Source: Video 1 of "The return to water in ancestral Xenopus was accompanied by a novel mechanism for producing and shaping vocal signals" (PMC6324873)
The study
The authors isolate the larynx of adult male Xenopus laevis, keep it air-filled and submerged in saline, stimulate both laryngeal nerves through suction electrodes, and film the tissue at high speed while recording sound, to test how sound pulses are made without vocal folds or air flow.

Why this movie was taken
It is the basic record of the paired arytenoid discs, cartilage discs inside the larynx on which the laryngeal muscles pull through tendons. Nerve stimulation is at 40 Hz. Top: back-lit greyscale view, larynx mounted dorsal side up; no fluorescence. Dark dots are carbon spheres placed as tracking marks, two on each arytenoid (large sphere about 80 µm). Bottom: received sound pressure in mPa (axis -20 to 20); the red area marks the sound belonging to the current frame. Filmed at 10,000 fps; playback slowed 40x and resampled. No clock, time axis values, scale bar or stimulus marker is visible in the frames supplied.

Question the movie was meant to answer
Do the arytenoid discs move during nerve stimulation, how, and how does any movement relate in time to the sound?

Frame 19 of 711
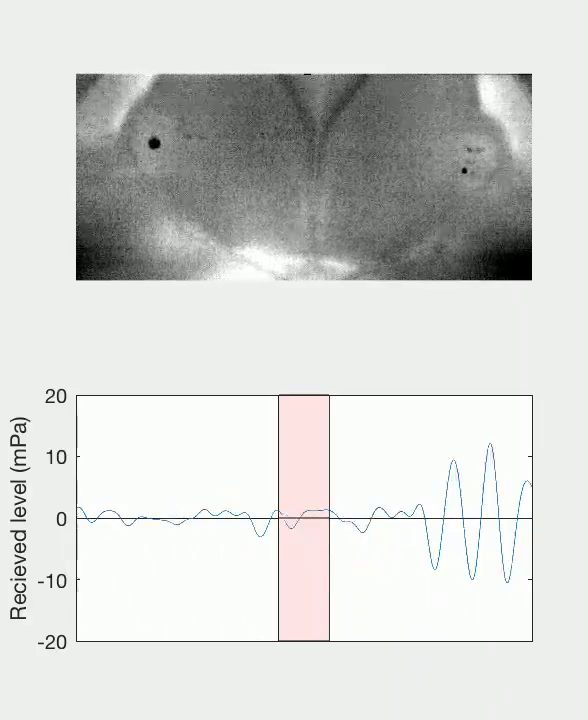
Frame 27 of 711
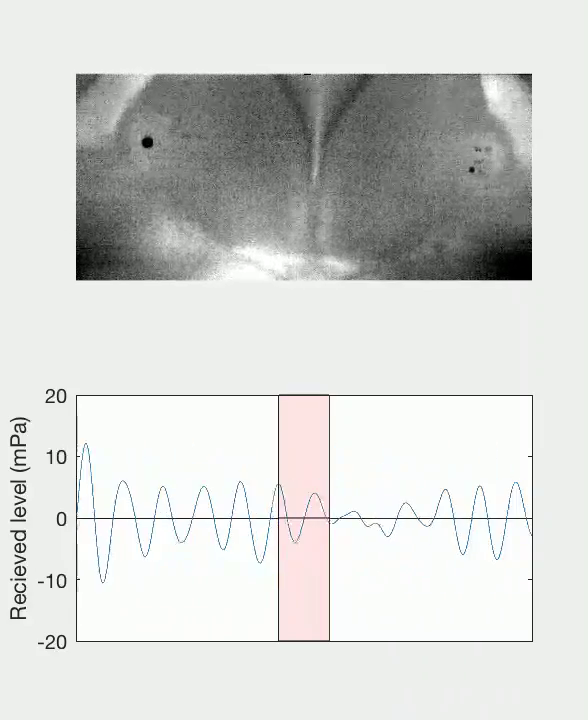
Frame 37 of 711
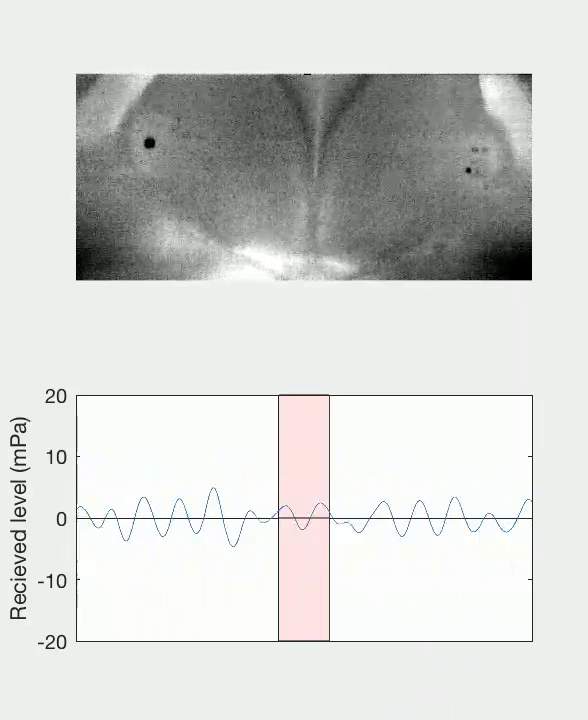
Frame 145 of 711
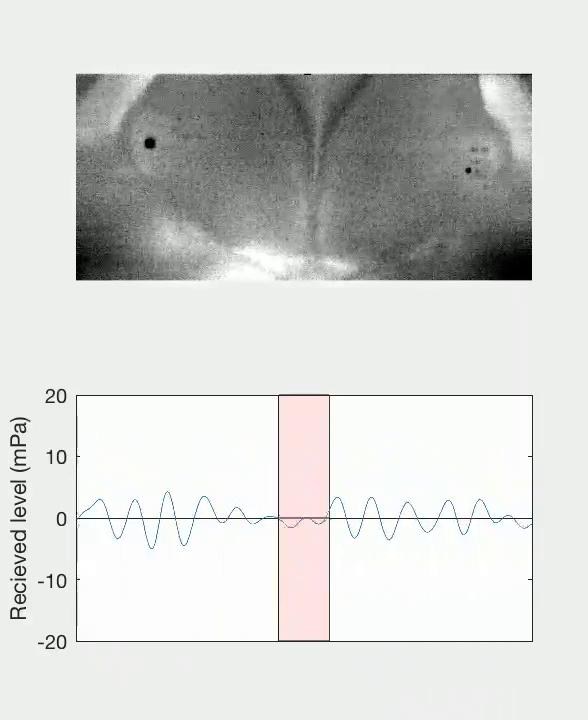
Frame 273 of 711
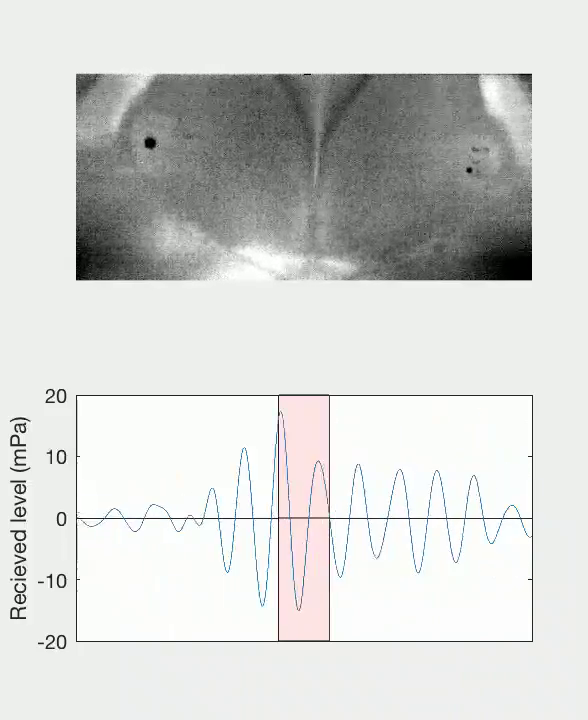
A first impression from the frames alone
Each click builds up over about three ringing cycles instead of starting at full strength. Seen: successive positive peaks grow before the maximum: roughly 4, 10 and 13 mPa around frame 163, 5, 12 and 14 around frame 305, and 6, 13 and 17 around frame 487. If one stimulus cycle is 25 ms, this build-up lasts about 1.5 ms. Established: one damped resonator struck by an instantaneous impulse is strongest at once and then decays. Inference: the trigger may itself last 1–2 ms, for example if the discs unpeel or accelerate progressively. Alternatively, two modes may start partly out of phase, or one vibrating structure may pass energy to another. This qualifies my earlier wording of an abrupt pulse from a brief trigger, and it limits models based on a single sudden implosion.

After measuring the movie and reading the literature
Frog click swells over about one millisecond
In all 20 clicks filmed from one isolated clawed-frog larynx, the sound grew for about a millisecond before its loudest wave, more slowly than one instant knock on a simple resonator would usually give; the paper plots this swell without analysing it, and the movie cannot tell which cause is right.

The cause of this swell cannot be settled from the movie. That needs unfiltered sound or vibrometry from the same larynx. What can be settled is that the swell is there.

When the two discs in the larynx snap apart, the click does not begin at full strength. I rebuilt the sound from the scrolling trace, whose overlapping frames agree to 0.05 mPa. In 20 of 20 clicks, all from one larynx, the loudest half-wave comes three to five half-waves after the first, and the envelope takes at least 0.6 ms to rise from 20 to 90%, median 0.85 ms. The average click runs 0.37, 0.61, 0.78, 0.91, 1.00 of its maximum. The first reader's '1.5 ms' is a little long.

The obvious worry is the authors' zero-phase 1-4 kHz filter. I passed ideal clicks through it, adding the trace's own noise. One resonator struck instantly met both criteria in 5.3% of draws, and the two lasting tones started together in 2.7%. So the filter adds perhaps half a cycle but is an unlikely full cause. That the plotted trace was filtered is itself inferred.

Two causes inside the animal remain, and my tests do not separate them. One is a trigger of finite length. Using the 20 clicks as a strobe, fast disc opening lasts about 0.7 ms, and Fig 1F shows a velocity pulse about 1 ms wide. Pushes of 0.7-1.1 ms resembled the data in 9-19% of draws. The other is interference among several modes: the lasting ring has tones at 1.80 and 2.11 kHz, and adding a third, free, short-lived mode resembled the data in 18%. I give both acting together about 40%. The specific version I first preferred, a fast mode cancelling the other two at the start, did no better (17%) and was usually too slow. Two modes in opposition fit the attack, but contradict the phases measured later in the ring. Reverberation in the small dish also survives; a laser trace from another species speaks weakly against it.

The paper already shows the effect. Fig 1E labels sound onset and maximum separately, and the text uses the millisecond onset against cavitation. I found no measurement or explanation of the swell there, nor in searches; Yager 1992 was unavailable. What is left is a count, a rise time and a filter check: orderly, but modest.

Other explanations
1. Finite trigger duration alone (about 25%). For: fast opening lasts about 0.7 ms; Fig 1F shows a velocity pulse about 1 ms wide; with noise, 0.7-1.1 ms pushes resembled the data in 9-19% of draws, as often as the multi-mode models. Against: noise-free simulations matched at most 1.3%; drives read by eye from Fig 1F fitted less well (early R2 0.80-0.93), with limited search.
2. Dish reverberation or recording chain (about 22%). For: 66 mm dish, authors note undissipated sound and a 1 kHz dish artefact. Against: by eye, the laser trace of an isolated X. boumbaensis larynx also peaks 1-2 ms after its start, at poor print resolution, another species. Could not be tested here.
3. Several modes with an effectively instantaneous strike (about 6%): three free modes resembled the data in 18% of draws, but the discs visibly take about 0.7 ms.
4. Filter alone on an instant strike (about 4%). Methods: 1-4 kHz zero-phase band-pass; that the movie trace was so filtered is inferred (97% of energy in band). Simulated rise 10-90% is 0.37-0.48 ms against 0.90 measured. With noise, both rise >=0.6 ms and >=3 half-cycles occurred in 5.3% (one mode) and 2.7% (dyad) of draws; data 20 of 20.
5. Previous click's residual ring, or a plotting artefact (about 3% together): mean pre-click level below about 0.5 mPa; overlapping frames agree to 0.05 mPa.

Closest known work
PMC6324873 (source, opened) is the nearest: it plots the same swelling pulse, notes the ms-scale onset, and proposes disc separation exciting laryngeal resonances. Left as new: only the 20-click count, the rise time, and the test against the published filter. PMC3111386 (passages opened): summarises Yager's implosion account for X. borealis, nothing on the attack in those passages. PMC10238090 (passages opened): neural control of click rate, nothing on click envelope in those passages. PMC10873622 (not opened, abstract only): sequential buckling clicks in moths, a distant analogue. Yager 1992 was not available and may describe the attack in X. borealis.

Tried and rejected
Digitising first failed for memory and was redone. The ordinary beat of the two late modes was rejected as the cause: extrapolated back it has maxima near -1.0 and 2.3 ms and a minimum near +0.8 ms, but the sound peaks at +0.25 ms. My first preference, a fast mode cancelling the dyad at onset, was tested and downgraded (17% of draws, too slow on the median). My first dismissal of a finite push was also withdrawn: it rested on noise-free simulations and did not hold with noise. An exact disc-to-sound delay is not claimed.

